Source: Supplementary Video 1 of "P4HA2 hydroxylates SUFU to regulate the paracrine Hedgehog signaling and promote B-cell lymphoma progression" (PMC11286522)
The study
The authors ask whether the prolyl hydroxylase P4HA2 has a role in Hedgehog signalling, a pathway that uses the primary cilium. They use cultured cells, knockout mice and lymphoma samples. KIF7 is a kinesin-4 protein of this pathway.

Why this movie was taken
It is part of the work on where P4HA2 and KIF7 are in the cell. NIH/3T3 mouse fibroblasts express Arl13b-mCherry (cilium marker; red, AF568 label), P4HA2-EGFP (green, AF488 label) and KIF7-BFP (blue, DAPI label); the colours are matched from the channel labels. Cells were serum-starved for 12 h, then given the Hedgehog pathway activator SAG (200 nM, 24 h), and imaged on an Airyscan confocal. Single panel. The three channels are taken one after another, a few seconds apart; the printed clock reads 0 s in the first frame and 583 s (red channel) in the last. It is unsure whether the file is one continuous recording or includes an untreated cell. Scale bar 0.5 µm.

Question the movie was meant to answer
Where are P4HA2 and KIF7 relative to the cilium, and does this change over time?

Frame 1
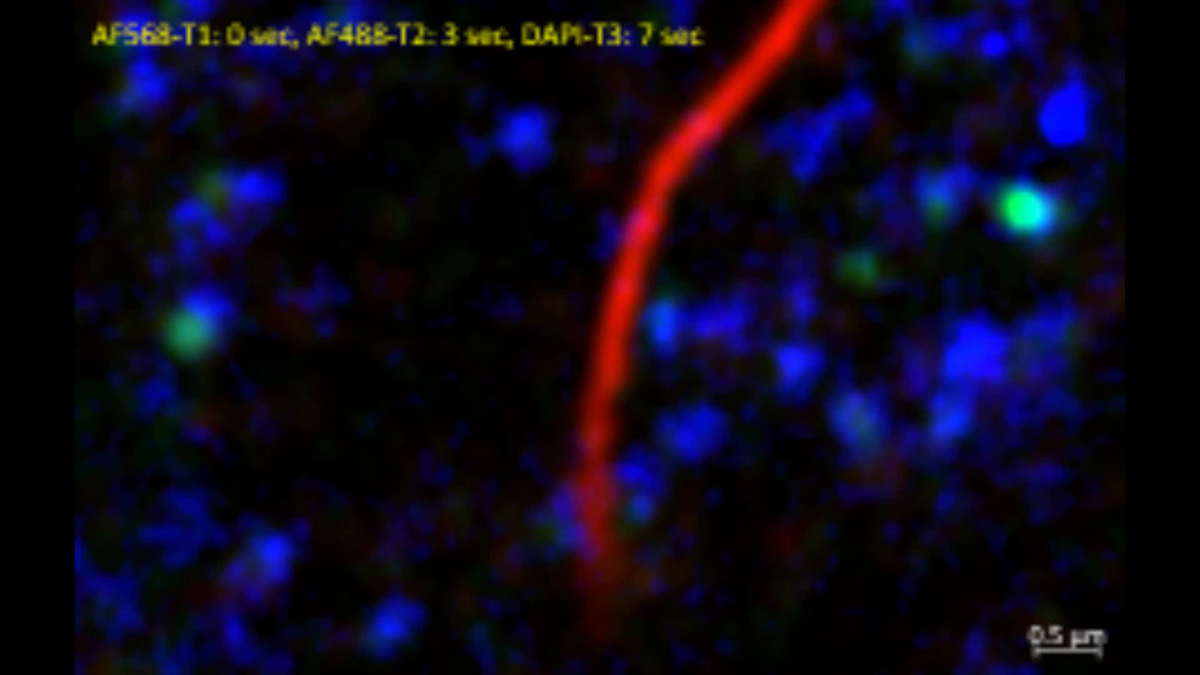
This fibroblast has built a primary cilium, a microtubule-cored antenna whose membrane is marked by the GTPase Arl13b. Serum starvation favours its assembly by bringing cells out of the cycle. SAG activates Smoothened, which in other work accumulates in the ciliary membrane and relieves Sufu's restraint of the Gli transcription factors. KIF7 is known to bind microtubule plus ends, organise the ciliary tip and concentrate there when the pathway is on [PMC12440355]. P4HA2 is best known for hydroxylating collagen prolines inside the ER, so a meeting with KIF7 would be unexpected; the movie asks whether it happens and whether it is at the cilium.

At the start, Arl13b outlines one smooth, bent cilium, with about 5 µm in view. One end fades out and the other leaves the field, so base and tip cannot be assigned. KIF7 sits mostly in scattered puncta around the cilium, some against its side, with only faint overlap on the shaft. P4HA2 is in far fewer spots; the brightest overlaps KIF7 a little over 2 µm from the nearest part of the shaft, and others lie close to KIF7. These could be shared vesicles or complexes, but overlap does not prove binding, and the seconds between channels could displace moving spots. Neither protein is visibly enriched along this cilium.

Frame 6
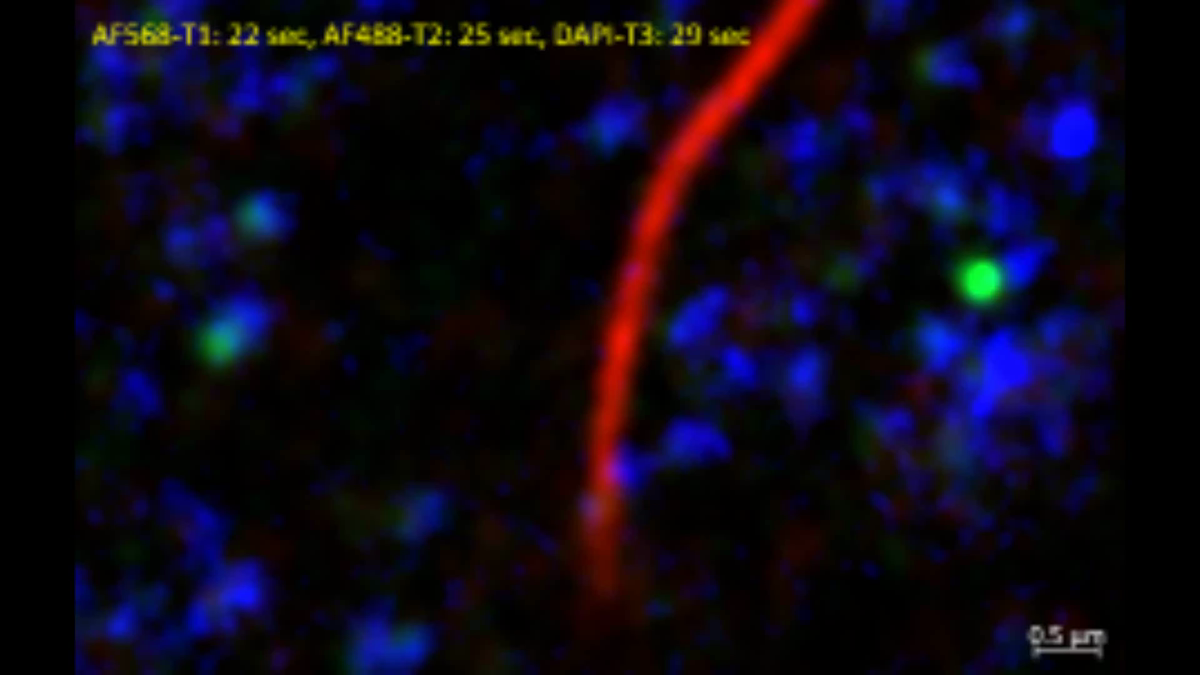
The P4HA2 spots look like small mobile carriers or assemblies that are not permanently joined to KIF7. If the brightest P4HA2 spot is the same one after the 22 s gap, it has travelled about 0.6 µm and now lies beside a KIF7 punctum rather than over it. The two proteins may have separated, or the KIF7 may belong to a different structure; the 4 s between their channels could also have created the earlier overlap or part of the present gap. Its net speed, about 0.03 µm/s, is far below typical motor runs, so confined diffusion or brief, interrupted transport would both fit.

Across the cilium, a P4HA2–KIF7 pair stays adjacent but shifts in roughly the same direction as the cilium and several KIF7 clusters, so cell or stage drift probably explains most of its movement. The cilium's bend relaxes slightly. KIF7 still touches its side, with only faint overlap, and neither protein accumulates along the shaft.

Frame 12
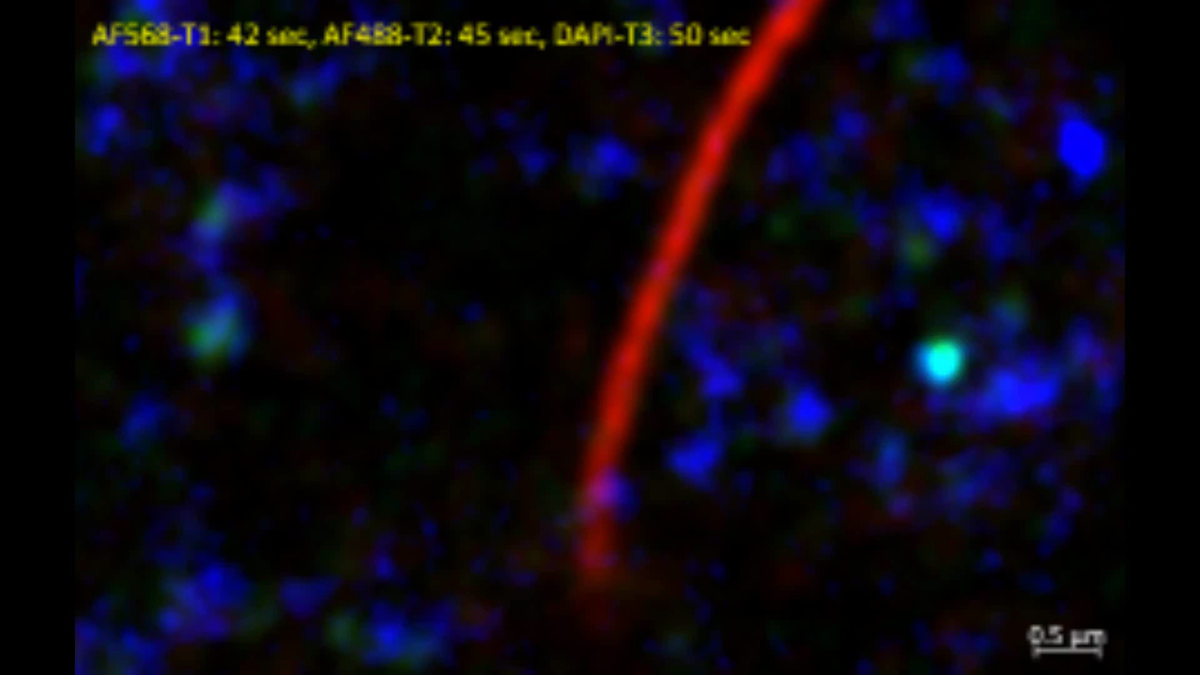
P4HA2 and KIF7 coincide again in the brightest P4HA2 spot, which suggests that the two may travel on one carrier or assembly, or meet repeatedly. If it is the same spot, it has moved another 0.65 µm or so in 20 s, mostly parallel to the cilium, and still lies more than 2 µm from the shaft. My earlier reading that the proteins are not permanently joined was too firm: the 22 s gap could come from a short, fast movement during the 4 s between channels. Separation and re-encounter, or chance overlap with another KIF7 punctum, also remain possible. On the other side of the cilium, the lower P4HA2–KIF7 pair stays together and overlaps more closely.

The cilium straightens further: its middle swings about 0.2 µm while its faded end barely moves, so it is flexing or tilting, not just drifting. KIF7 still touches the shaft near that end, but neither protein accumulates along it.

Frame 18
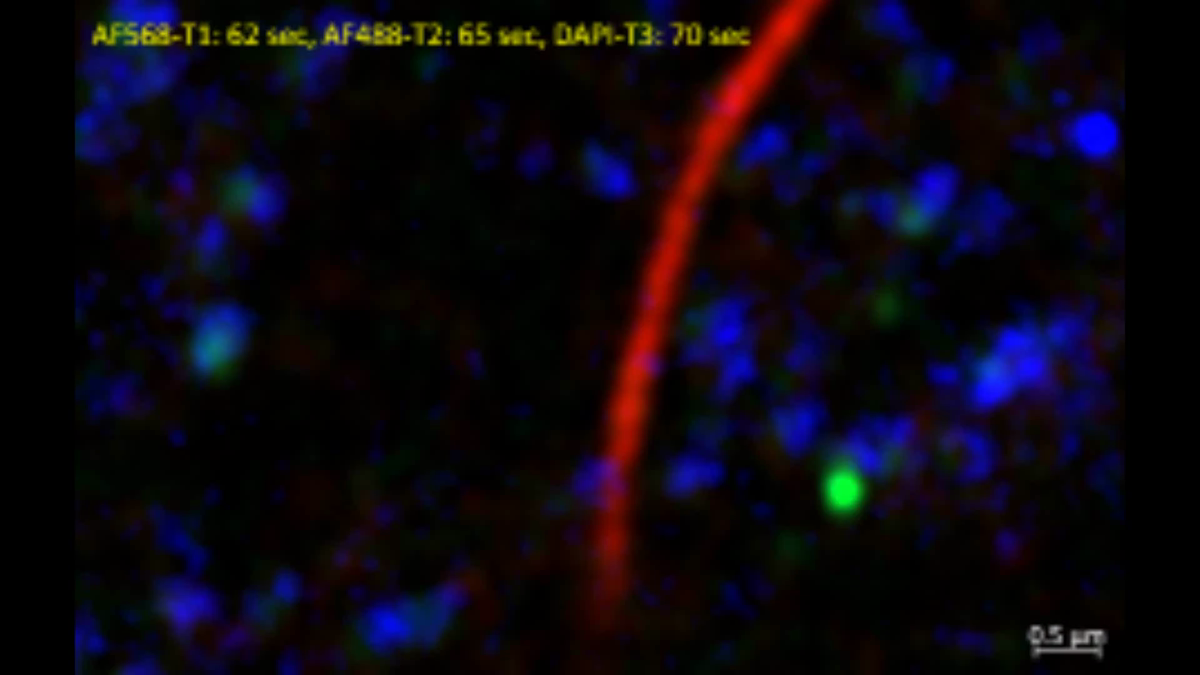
The brightest P4HA2 structure is now without KIF7, so the two probably do not share one stable carrier. If it is the same spot, it has moved about 1.2 µm in 20 s, its longest step yet, and has come to about 1.7 µm from the cilium. A KIF7 cluster lies about 0.3 µm away, but no compact KIF7 punctum like the one that overlapped it before is nearby. Delay between channels alone would leave that punctum displaced, not missing, unless it also left focus, so separation or an earlier chance overlap now seems likelier. Its net 0.06 µm/s still fits diffusion or interrupted transport. The lower P4HA2–KIF7 pair across the cilium remains together.

The cilium bends again as its faded end swings about 0.1 µm toward the bright spot. The KIF7 punctum there barely follows and now lies on the shaft's opposite side; it may be beside, above or below the cilium rather than attached. Neither protein accumulates along the shaft.

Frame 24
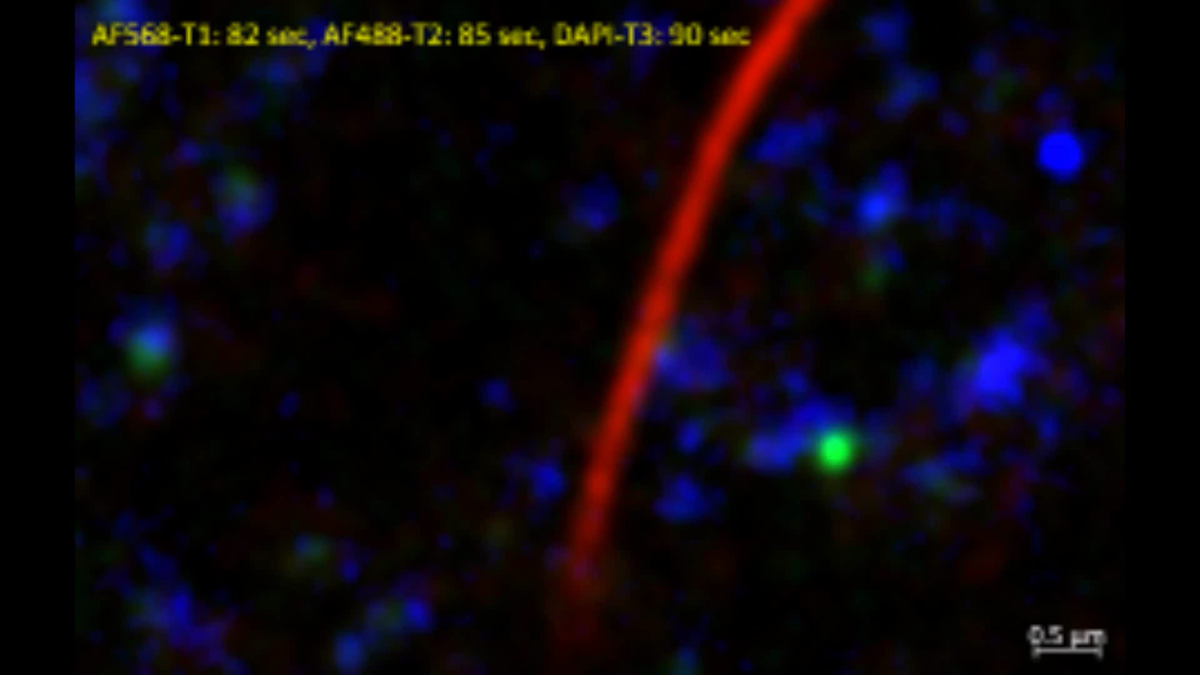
The cytoplasmic KIF7 structures on both sides of the cilium shift roughly 0.2–0.5 µm the same way, while the cilium's upper shaft barely moves and only its faded end swings about 0.2 µm with them, straightening the bend. Pure stage drift would have carried the whole shaft along, so the cytoplasm is probably flowing or deforming around a flexible cilium held more firmly beyond the field. The KIF7 punctum near the faded end, if it is the same one, now stands clear of the shaft, which supports its having been nearby rather than attached. Another KIF7 cluster comes into contact higher up, with a trace of P4HA2 at the contact, but the shaft itself still shows no clear enrichment.

The brightest P4HA2 spot moves only about 0.3 µm, mostly back along the cilium against its previous direction, and stays about 1.6 µm from the shaft, now touching a KIF7 cluster. A long step followed by a short reversal fits diffusion or interrupted movement better than steady transport, and this meeting could be chance crowding. The lower pair across the cilium moves about 0.5 µm and remains together, so some P4HA2 and KIF7 may share a carrier.

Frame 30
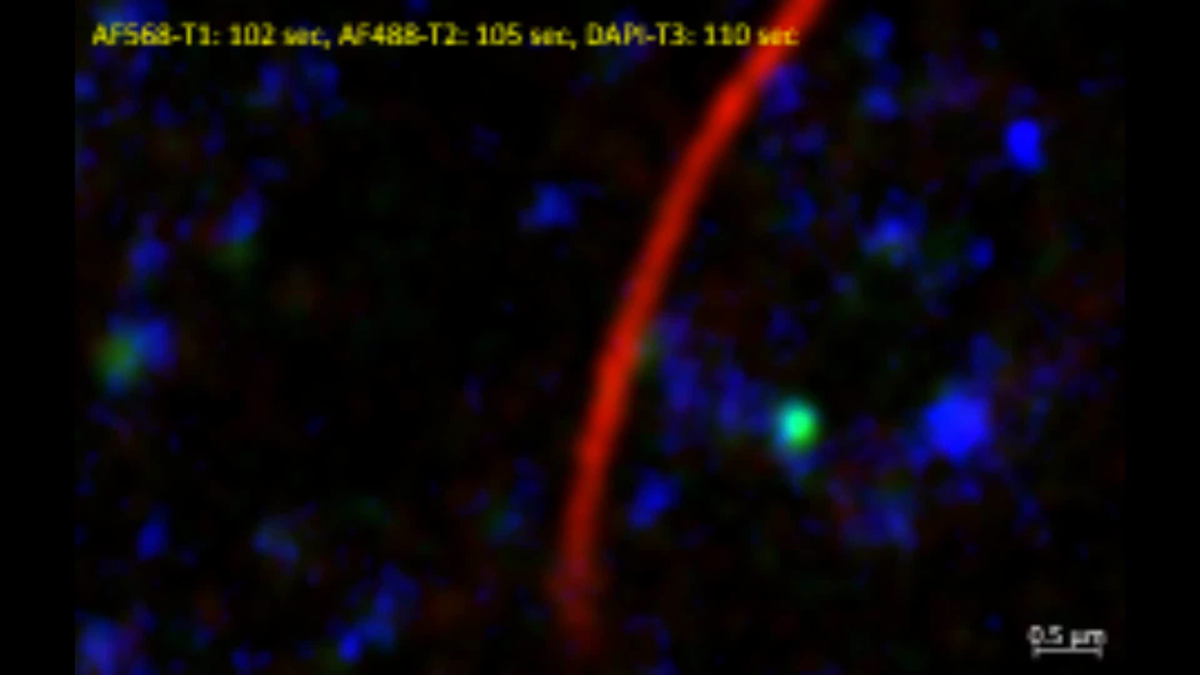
KIF7 signal reappears directly over the brightest P4HA2 structure, so the two proteins meet again, still about 1.4 µm from the cilium. The structure moves only about 0.3 µm, too slowly for the 5 s between channels to explain the overlap easily. Renewed contact with the KIF7 cluster it was touching is likely, but KIF7 on the same carrier passing in and out of focus would also fit, so the note at 62 s ruled out a shared carrier too readily.

Several KIF7 puncta on both sides of the cilium shift about 0.3 µm the same way, so most of the structure's step was probably passive. The cilium's middle bows about 0.2 µm with them while its ends move less, again suggesting flexing in a deforming cytoplasm. The pair across the cilium partly separates, its P4HA2 moving while KIF7 stays, which weakens the case for a shared carrier there. The KIF7 cluster with a trace of P4HA2 stays against the moving shaft, perhaps tethered, but neither protein accumulates along the cilium.

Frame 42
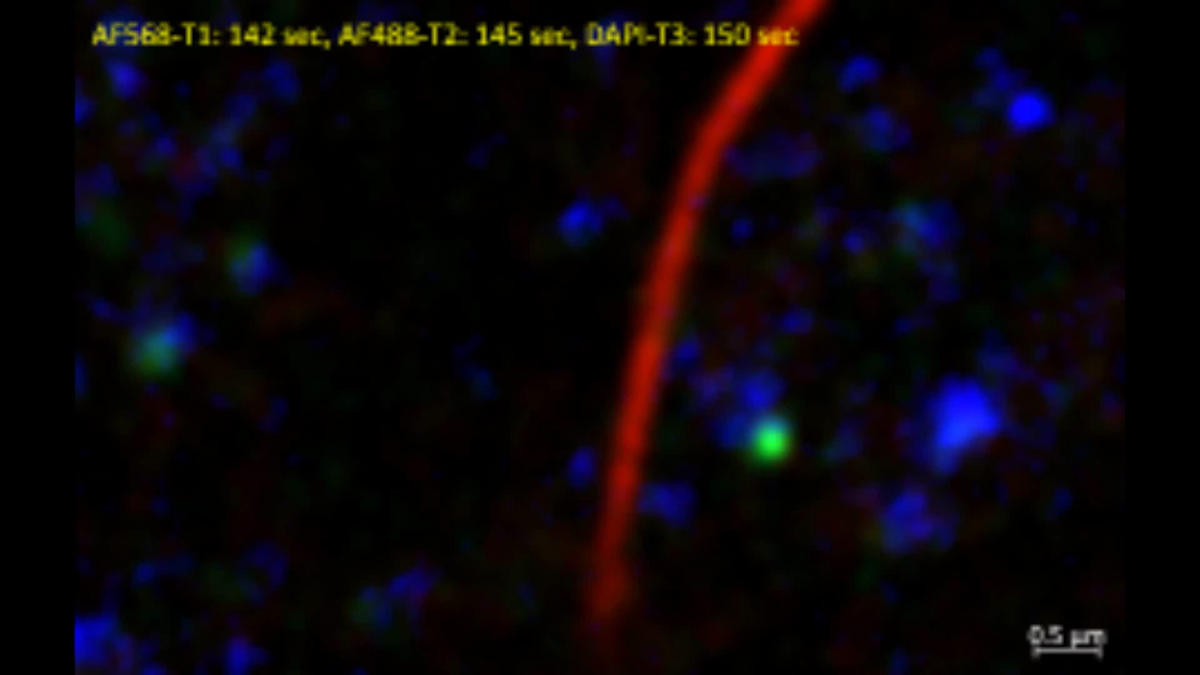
P4HA2 and KIF7 stay closely associated over these 40 s, but their overlap keeps loosening and re-forming. The brightest P4HA2 structure moves only about 0.25 µm and loses most of the KIF7 signal directly over it, while a KIF7 cluster remains against its side. Contact since 82 s suggests loose tethering or a shared crowded compartment better than a brief collision, though neither shows binding. The pair across the cilium overlaps again, so its partial separation at 102 s was weaker evidence against a shared carrier than I suggested.

The cilium's lower shaft swings about 0.3 µm toward the bright spot while its upper part barely moves, sharpening the bend between them. The gap narrows from about 1.4 to 1.0 µm, as much through this flexing as through the spot's own movement. KIF7 puncta across the cilium shift the same way, but large clusters on the bright spot's side hardly do, arguing against whole-field drift. The P4HA2 trace beside the shaft fades, and neither protein accumulates along the cilium.

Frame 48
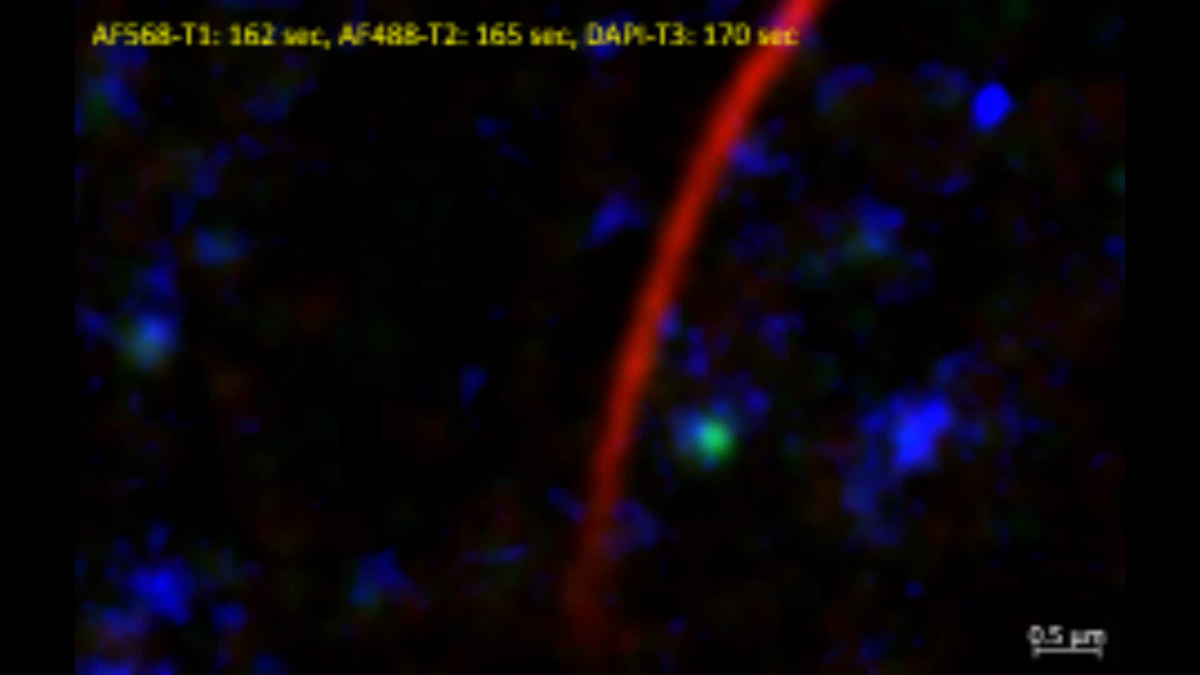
P4HA2 and KIF7 overlap again in the brightest P4HA2 structure, with KIF7 strongest on its cilium-facing side. Repeated loosening and re-forming since 82 s fits loose tethering or a shared crowded compartment, though rotation of one carrier or the delay between channels could also alter the overlap.

The structure moves about 0.4 µm toward the cilium, narrowing the gap to roughly 0.7 µm. Most of this is probably passive: the large KIF7 clusters and a P4HA2–KIF7 pair on the same side shift about 0.3 µm in the same direction, so directed delivery to the cilium is not needed to explain it. The lower shaft swings back only about 0.1 µm the same way while the upper part barely moves, easing the bend, and a KIF7 punctum across the cilium moves oppositely. That mixed motion fits local cytoplasmic deformation plus flexing better than uniform drift.

The pair across the cilium still overlaps. KIF7 contacts the shaft's side, but neither protein accumulates along it.

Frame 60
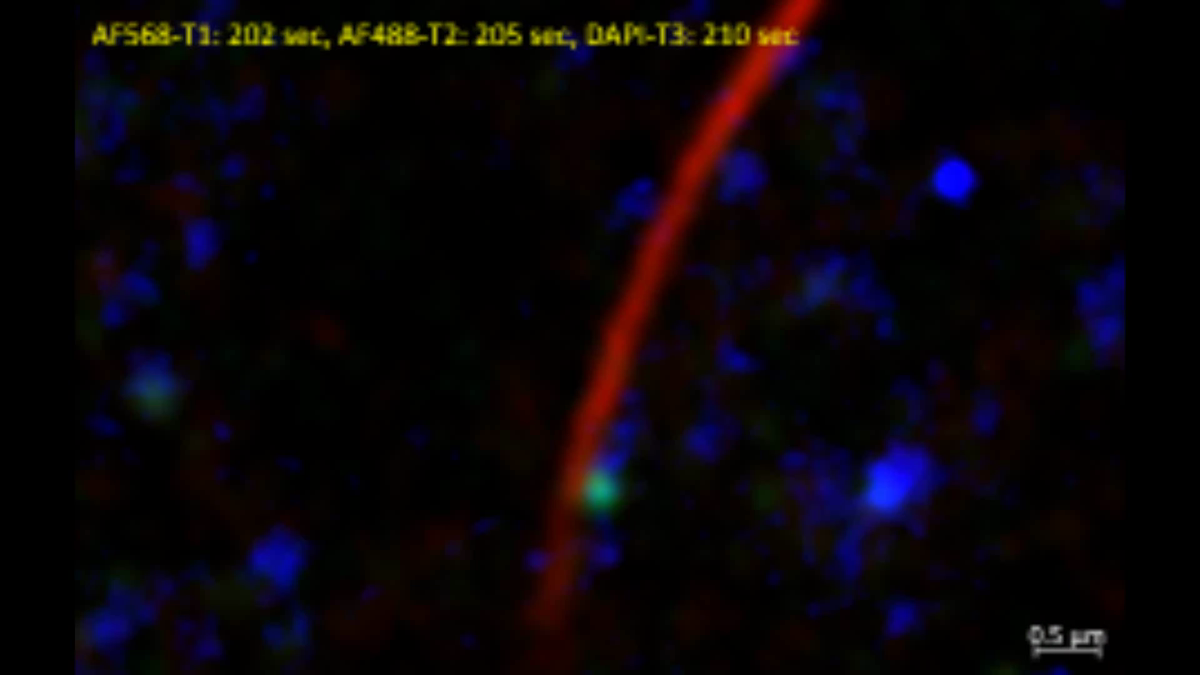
The P4HA2–KIF7 structure closes on the cilium and now appears to touch its side, about 0.2 µm from the shaft's midline after starting roughly 0.7 µm away. Cytoplasmic deformation alone no longer explains this: the structure shares its neighbours' 0.4 µm or so of motion along the cilium, but moves about 0.6 µm farther toward the shaft than the KIF7 clusters on its side do, while the lower shaft itself swings 0.2–0.3 µm away. Slow transport, capture or biased diffusion are possible; about 0.02 µm/s is still far below a steady motor run.

KIF7 leads P4HA2 by about 0.15 µm midway, then overlaps it closely at the shaft. A single carrier moving this fast would shift by nearly that much in the 5 s between their channels, so shared travel gains support. The contact could still be a pass above or below the cilium, and neither protein spreads along the shaft.

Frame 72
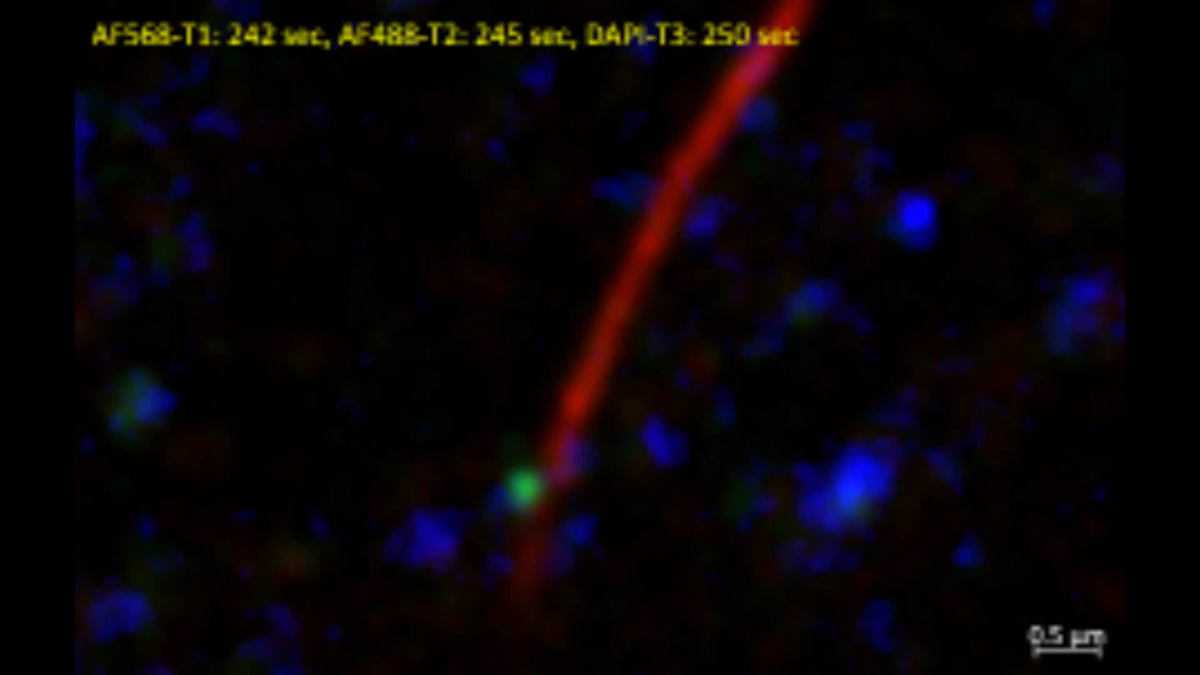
The P4HA2–KIF7 structure passes over the cilium's midline: it starts beside the lower shaft, overlaps the midline with both proteins at 222 s, and is now centred about 0.15 µm beyond it, still touching the shaft's opposite edge. A vesicle or large assembly could not cut through an intact cilium, so it probably lies above or below, or slides around the outer membrane. The contact at 202 s therefore looks less like entry into the cilium. Staying close for 40 s still allows loose surface tethering.

The structure moves about 0.55 µm, roughly twice the 0.3 µm shift of the large KIF7 cluster in the same direction, while the lower shaft swings only about 0.15–0.2 µm. Its movement is thus partly passive. On the far side, a bright KIF7 cluster, if it is the same one, moves about 1 µm toward the cilium between 222 and 242 s, opposite to the structure and its surroundings. Shared flow cannot carry it that way, so independent transport, a local counterflow or a second cluster coming into focus is needed.

Direct overlap weakens, with faint KIF7 ahead of P4HA2, as the channel delay would produce for a shared carrier. Brief KIF7 overlap higher up does not build into enrichment.

